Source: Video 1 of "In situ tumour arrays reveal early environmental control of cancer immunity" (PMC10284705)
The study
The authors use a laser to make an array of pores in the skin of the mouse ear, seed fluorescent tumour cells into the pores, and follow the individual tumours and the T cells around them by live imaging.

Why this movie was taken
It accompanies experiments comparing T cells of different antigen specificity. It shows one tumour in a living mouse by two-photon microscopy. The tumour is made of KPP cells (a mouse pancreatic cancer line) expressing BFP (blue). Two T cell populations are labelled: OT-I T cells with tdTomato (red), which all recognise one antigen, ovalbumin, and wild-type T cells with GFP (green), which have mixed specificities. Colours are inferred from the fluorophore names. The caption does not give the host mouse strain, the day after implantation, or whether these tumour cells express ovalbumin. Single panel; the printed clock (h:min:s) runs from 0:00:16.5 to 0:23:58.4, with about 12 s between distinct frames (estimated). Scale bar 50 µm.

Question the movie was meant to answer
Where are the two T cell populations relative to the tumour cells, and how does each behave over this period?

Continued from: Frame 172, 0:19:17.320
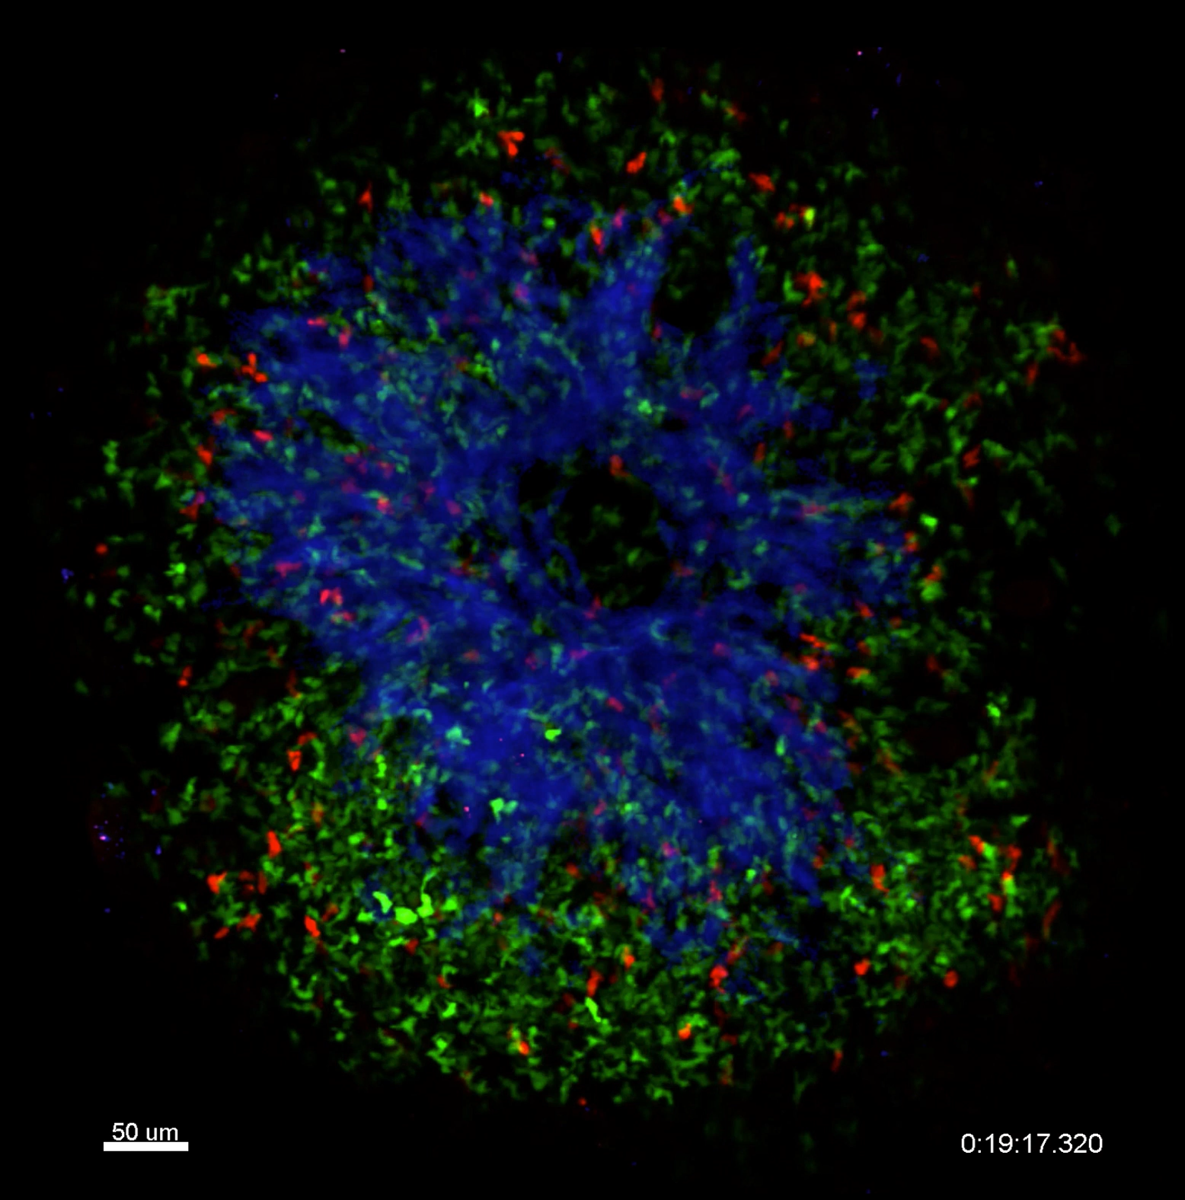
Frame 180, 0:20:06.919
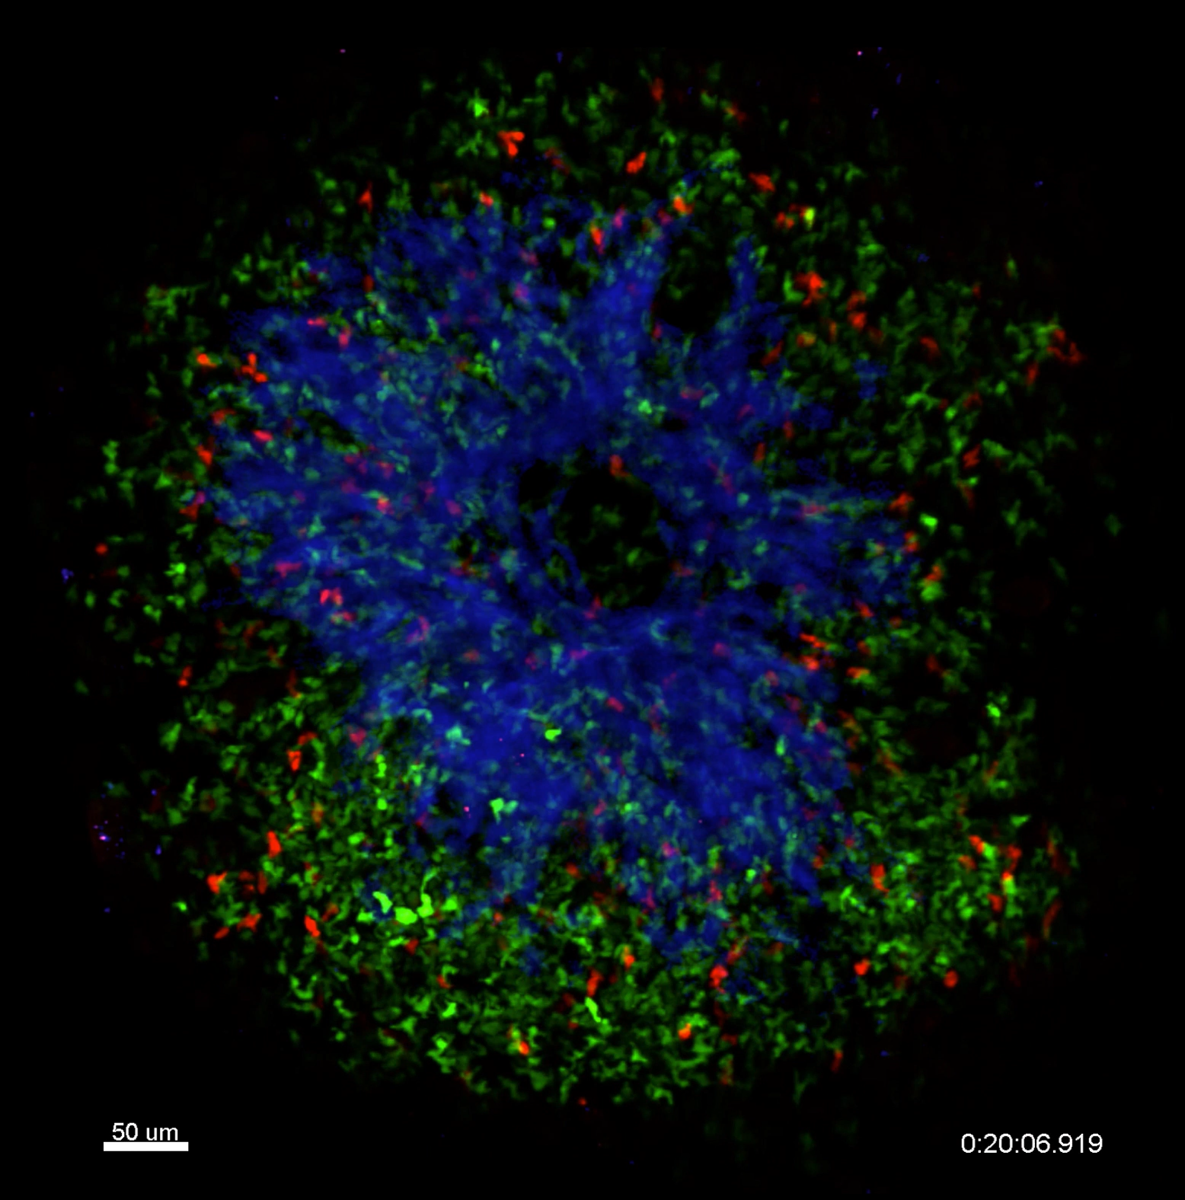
Neither T cell population visibly moved or reshaped over these 50 s, but this is almost certainly the same image repeated rather than a pause in the tissue. Every OT-I and wild-type cell keeps its exact outline, including the forked OT-I cell in the upper cuff and the chain of bright wild-type cells in the lower cuff. Even dim cells inside the gap and the fine texture of the KPP lobes are unchanged. Living T cells that were crawling at about 10 µm/min a step earlier would not all freeze together, and even arrested cells usually flicker at their edges. The interval is shorter than the roughly 66 s sampling step inferred earlier, so a held image is expected. It therefore adds no evidence of antigen-driven arrest, and the apparent contact within the wild-type chain has not been tested further.

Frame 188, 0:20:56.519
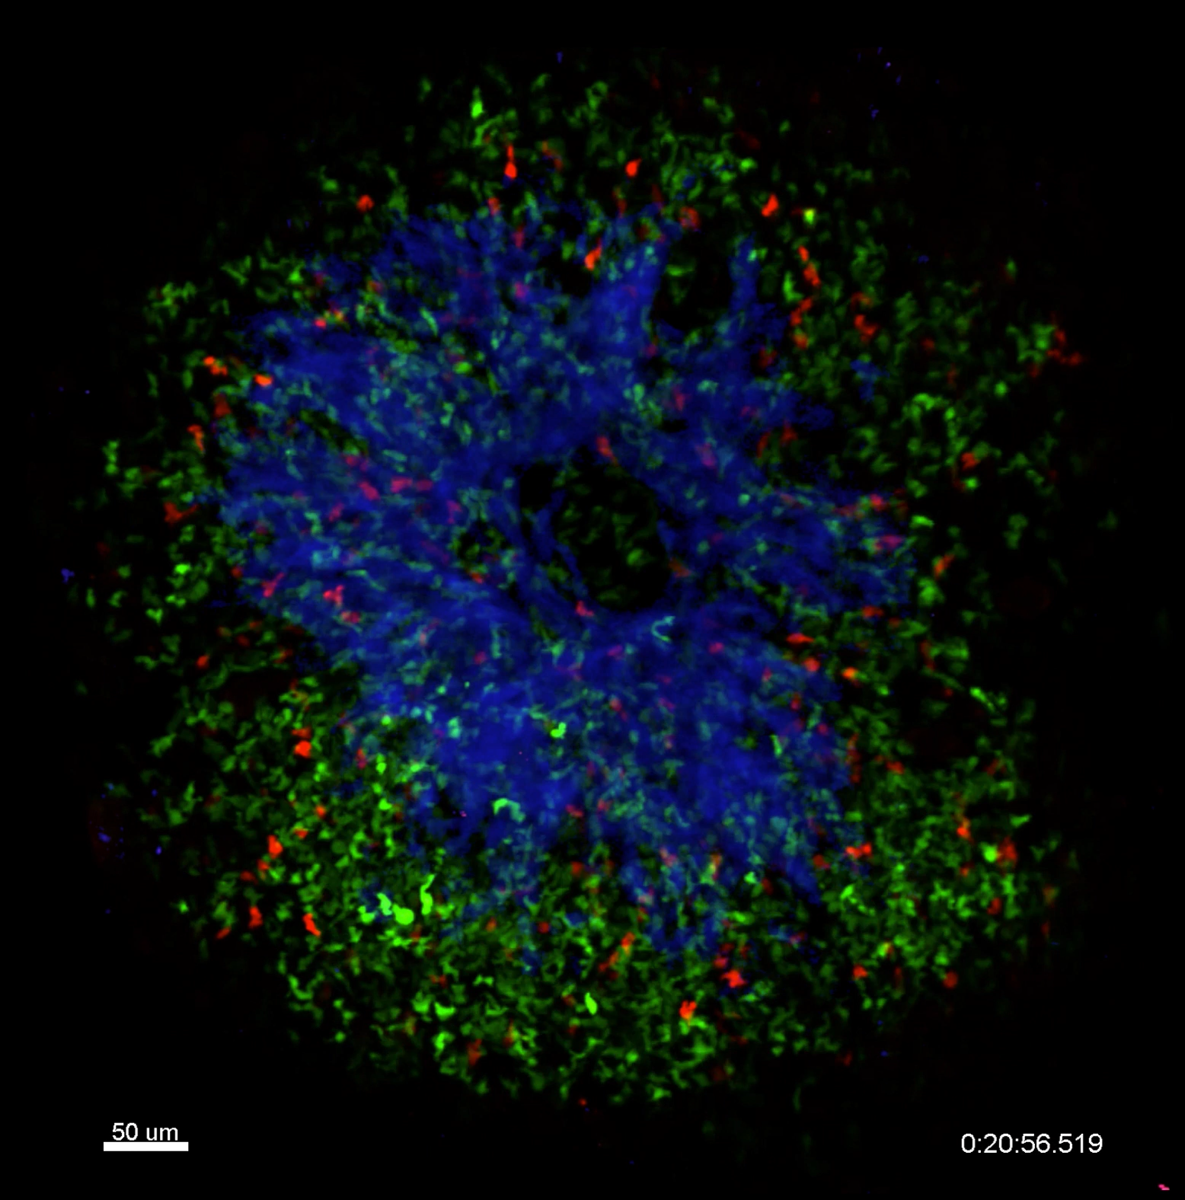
T cells of both populations have resumed visible crawling within an unmoving tumour, which confirms that the earlier freeze was a repeated image. The forked OT-I cell in the upper cuff has resolved into a single streak with a bulbous end about 10 µm nearer the tumour, as if one of its two fronts was retracted and the other kept. The neighbouring OT-I bunch has strung out into a loose chain, so bunching was brief again.

In the lower cuff, the apparent wild-type chain opens: one of the three bright cells stands upright and apart while the other two remain close. Any contact there was therefore partly temporary. On the gap's upper rim, the recently arrived OT-I cell shifts about 13 µm along the margin. Just below the gap, a thin, hooked wild-type cell appears inside KPP tissue, having bent between tumour cells or entered the imaged depth.

An OT-I cell in the lower cuff moves about 14 µm tumourward, but others disperse, so no collective recruitment is evident.

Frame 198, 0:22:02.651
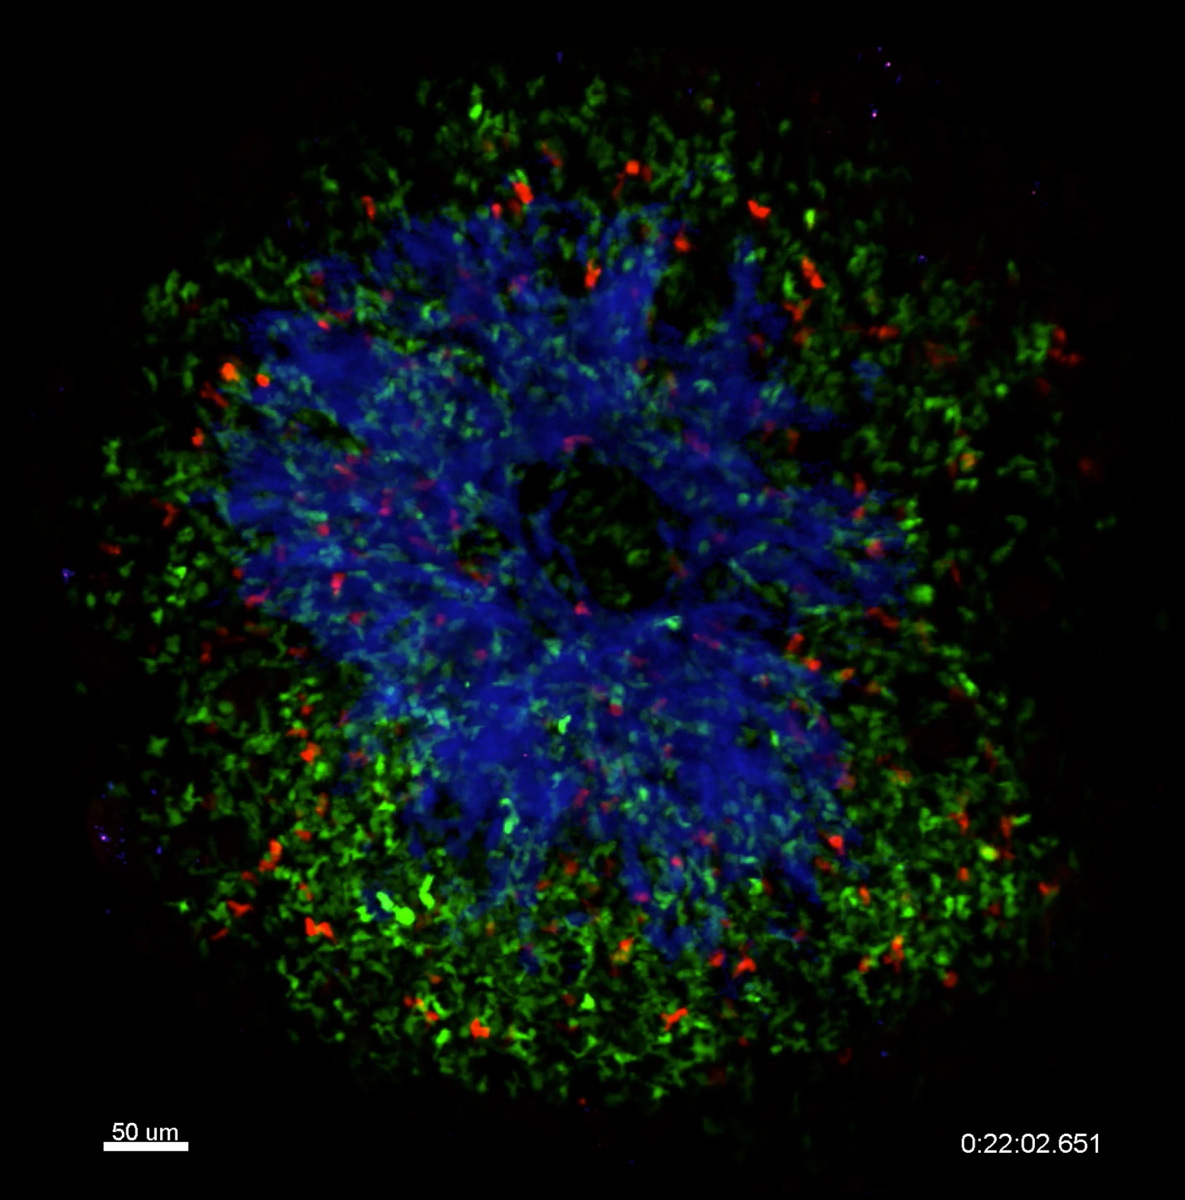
Individual OT-I cells continue crawling at ordinary tissue speeds, while several wild-type cells reshape almost in place. The forked-then-streaked OT-I cell in the upper cuff has probably contracted into a blocky body about 14 µm closer, now at the KPP margin. This supports the view that it kept the tumour-facing front. On the gap's upper rim, the OT-I cell flattens along the edge about 17 µm further on, as if guided by the tumour border.

Just below the gap, the hooked wild-type cell straightens into a short wedge within 10 µm, and an arched one at the lower tumour margin turns upright. Such turning suggests contact scanning or a change of leading edge without much travel. The three bright wild-type cells barely change.

Near the side lobe, an OT-I cell rounds up about 9 µm inward beside one that holds, but a lower-cuff cell shifts outward. Movement is still mixed in direction, with no general homing or arrest.

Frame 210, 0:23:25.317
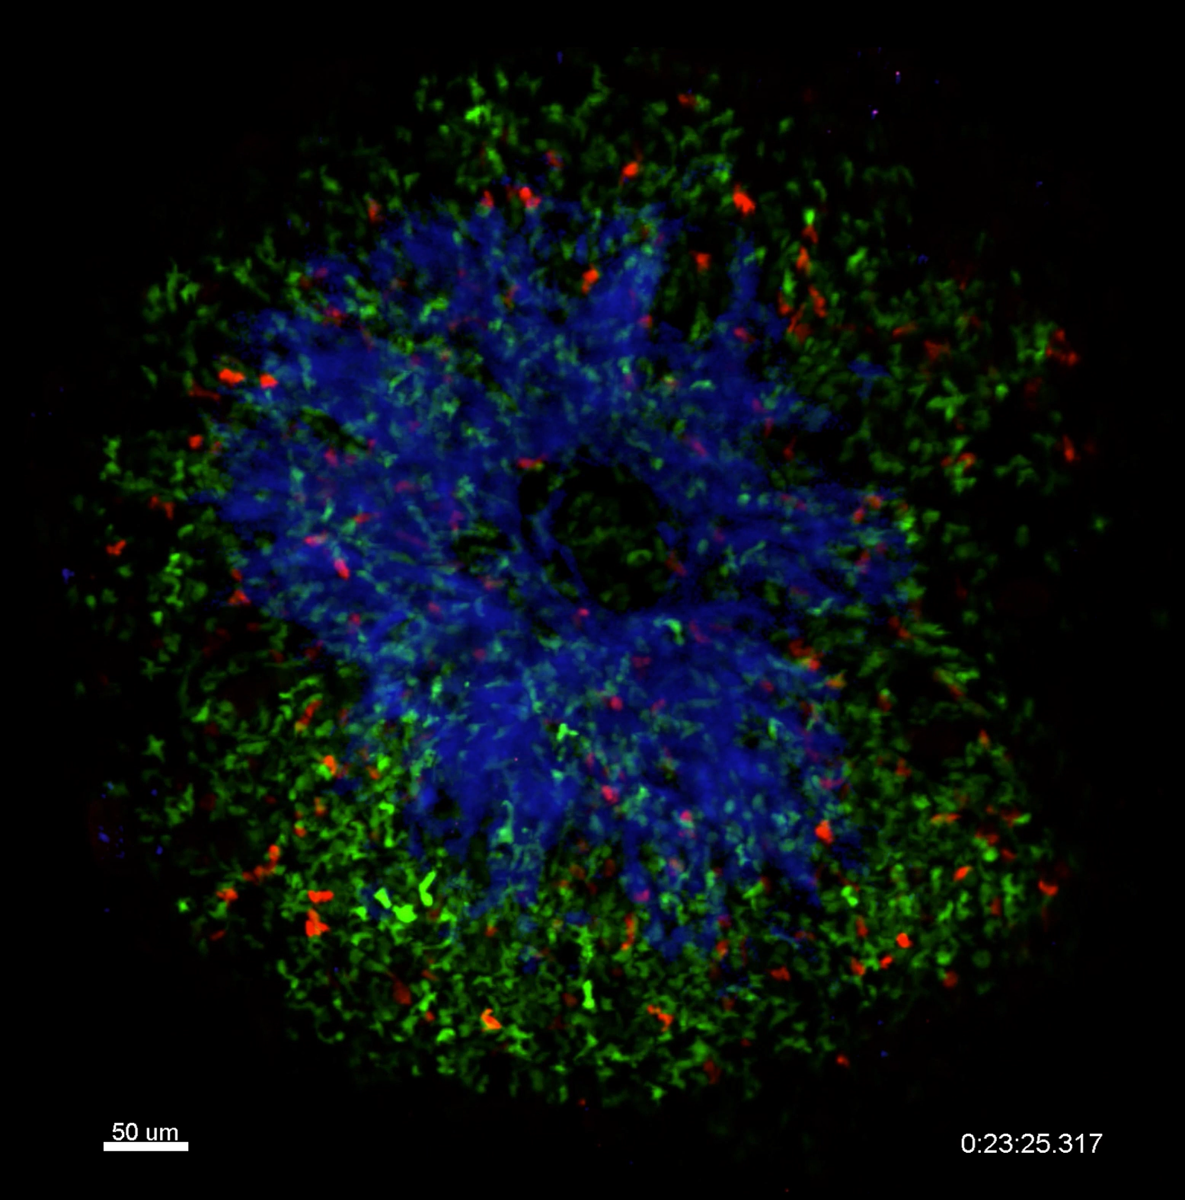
OT-I cells keep redistributing around the tumour margin, while several wild-type cells remodel without travelling. Along the upper flank, two main OT-I bodies give way to a strung-out line of about five beside an outer KPP strand. Cells there probably separated and others crawled in or rose in depth. In the lower cuff, one OT-I body becomes two, but the second probably arose from a dim neighbour that shifted about 9 µm and brightened, so this is not evidence of division.

Wild-type cells again change shape in place: the wedge below the gap bends back into a hook, and one of the three bright cells becomes more compact. The paired OT-I cells at the side lobe's edge and the lower-rim cell also stay.

The upper-rim OT-I signal now lies about 30 µm farther round the gap, in the same direction as its earlier steps of about 13–24 µm. The speed is unusually high for one cell in roughly 66 s, so this match is uncertain, but the consistent direction fits a cell following the tumour border. The main KPP lobes hold.

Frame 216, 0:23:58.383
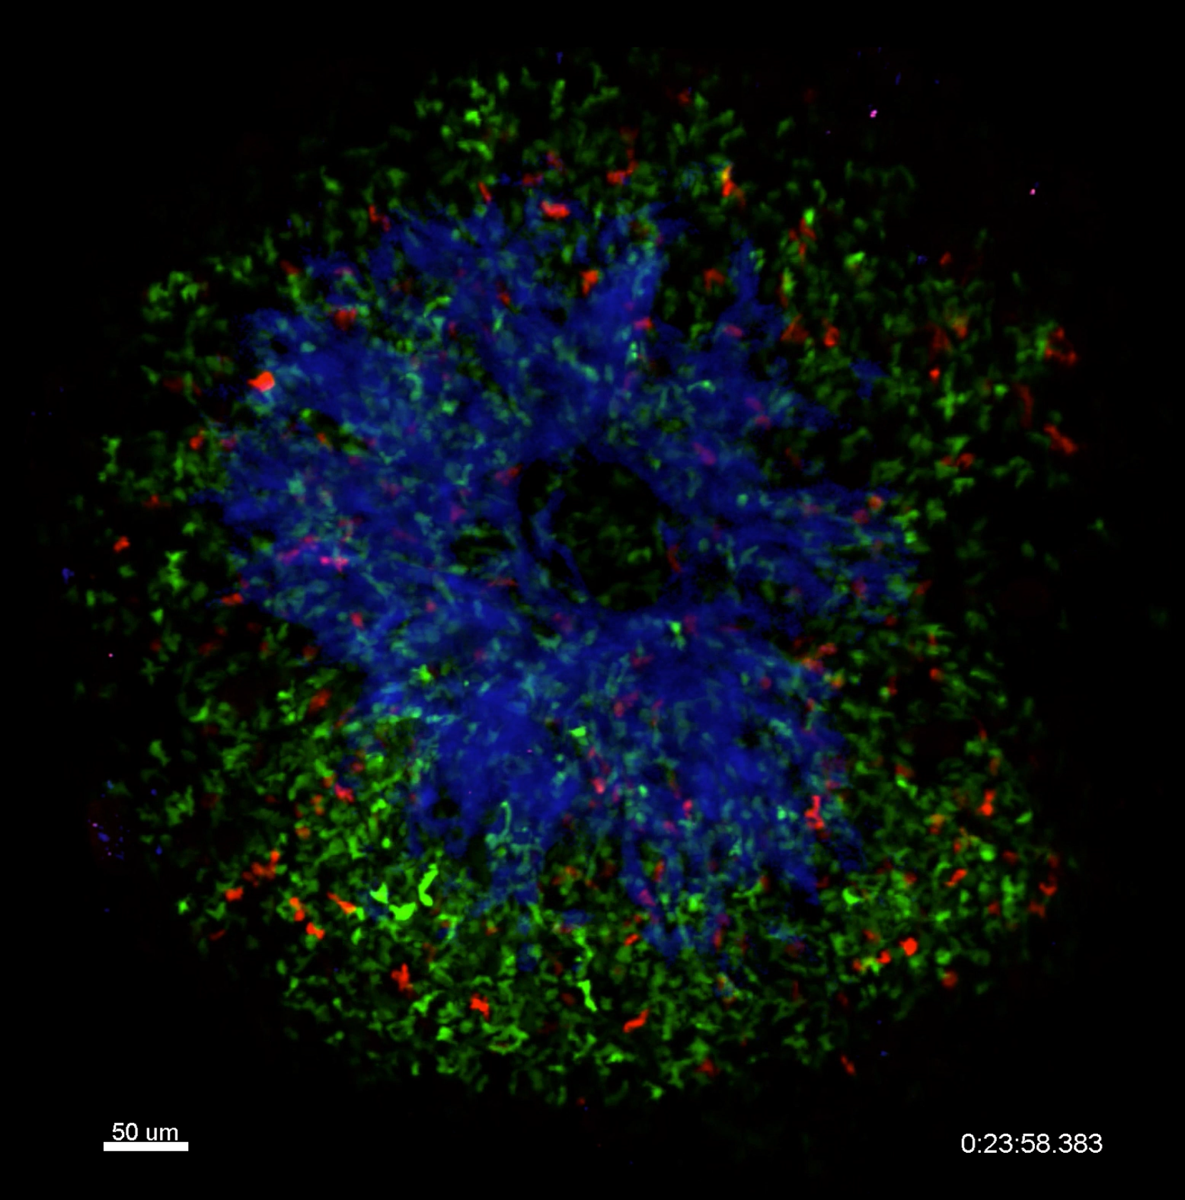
T cells of both populations are still crawling and reshaping at the end. In the lower cuff, an OT-I cell draws out into a tapered body about 14 µm nearer the three bright wild-type cells. Two other OT-I cells, one in the lower cuff and one at the tumour margin, shift about 11–12 µm tumourward, while another moves about 14 µm sideways. The upper-rim OT-I signal lies about 16 µm farther on in the same direction. A wild-type cell in the lower cuff extends a long tail, and the hooked one below the gap becomes compact again. The upper-flank OT-I line breaks up, and the side-lobe pair is reduced to one larger body, by close contact, departure or a change in depth.

Over 24 minutes, two of the three bright wild-type cells stayed within about 10 µm of where they began, while the third crept 20–30 µm toward them, so the trio drew together. The cuff now reaches 15–50 µm farther out, and the KPP mass has crept about 10 µm. Fewer bright OT-I cells show over the tumour, but dim ones remain, so fading or a depth shift explains this better than mass departure. Both populations occupied cuff and tumour without collective arrest, and no specificity effect is established, especially as tumour ovalbumin is unstated.

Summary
Two T cell populations crawl through and around a small KPP tumour in ear skin. At 0:16, wild-type cells form a dense cuff and overlap the tumour, while sparser OT-I cells lie in both. From one image to the next (usually about 66 s) the tumour shifts by 1 µm or less, so the T cells supply most of the movement. Stretching, contracting and turning fit amoeboid migration, with apparent speeds often near 10 µm/min, although identities across steps are uncertain.

OT-I groups repeatedly form and break up. One OT-I/wild-type pair stays together from 1:06 or earlier to 10:44 and has parted by 11:50. Some cells of both populations pause for minutes, including a round OT-I cell in the lower outer cuff (0:16 to 6:36) and bright wild-type cells in the lower cuff. From about 15:00, one OT-I signal travels around the gap's upper rim.

Slow changes build up beneath this. By 18:11 the T cell halo reaches roughly 15–45 µm farther out on most sides, the KPP mass has crept about 10 µm and its BFP area has grown by about 15%, before shrinking again. Depth drift or tissue deformation could explain this.

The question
Partly answered. Both populations occupy cuff and tumour throughout (0:16, 5:30, 12:57, 19:17, 23:58), although overlap with BFP may include cells above or below tumour cells. Wild-type cells dominate the cuff; OT-I cells are sparse in both places. Both contain travelling and paused cells. Measured over all cells, OT-I cells do not stay put more than wild-type cells: after one step, about 40% of the brightest OT-I area in the cuff is still occupied (beyond chance), against 54% for wild-type, and about 35% against 40% over the tumour. There is thus no sign of OT-I arrest as a population, but crowding, shape change and depth drift affect this measure. No effect of specificity can be concluded without single-cell tracking in depth and knowing whether the tumour presents ovalbumin. In another mouse pancreatic tumour, ovalbumin did increase OT-I arrest (PMC9913970).

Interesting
1. Three unusually bright wild-type cells remain in the lower cuff. Two end within about 10 µm of where they began, while the third creeps 20–30 µm toward them and onto a small outlying BFP patch (0:16, 12:57, 19:17). They could be scanning an outlying tumour cell or its debris, or adhering to host cells. The persistence is clear, the association tentative. Three-dimensional imaging with antigen-presenting-cell and activation markers would test it.

2. The OT-I/wild-type pair stayed close for nine to ten minutes, with centres only 2–3 µm apart for much of that time, then parted (1:06, 10:44, 11:50). A shared antigen-presenting cell, direct adhesion or a common confined space could explain this. I am fairly confident of the proximity, not of contact or signalling. Labelled dendritic cells, calcium reporters and adhesion blockade would distinguish these.

3. Bright OT-I cells over the tumour fall by more than half by 23:58, but dimmer ones remain in nearly the original number. The stationary OT-I cell on the gap rim fades in place, and BFP and wild-type signal over the tumour also weaken by about 30%. I therefore favour depth drift, light loss or bleaching over outward migration. Collagen landmarks and tracking in full depth stacks would separate these explanations.

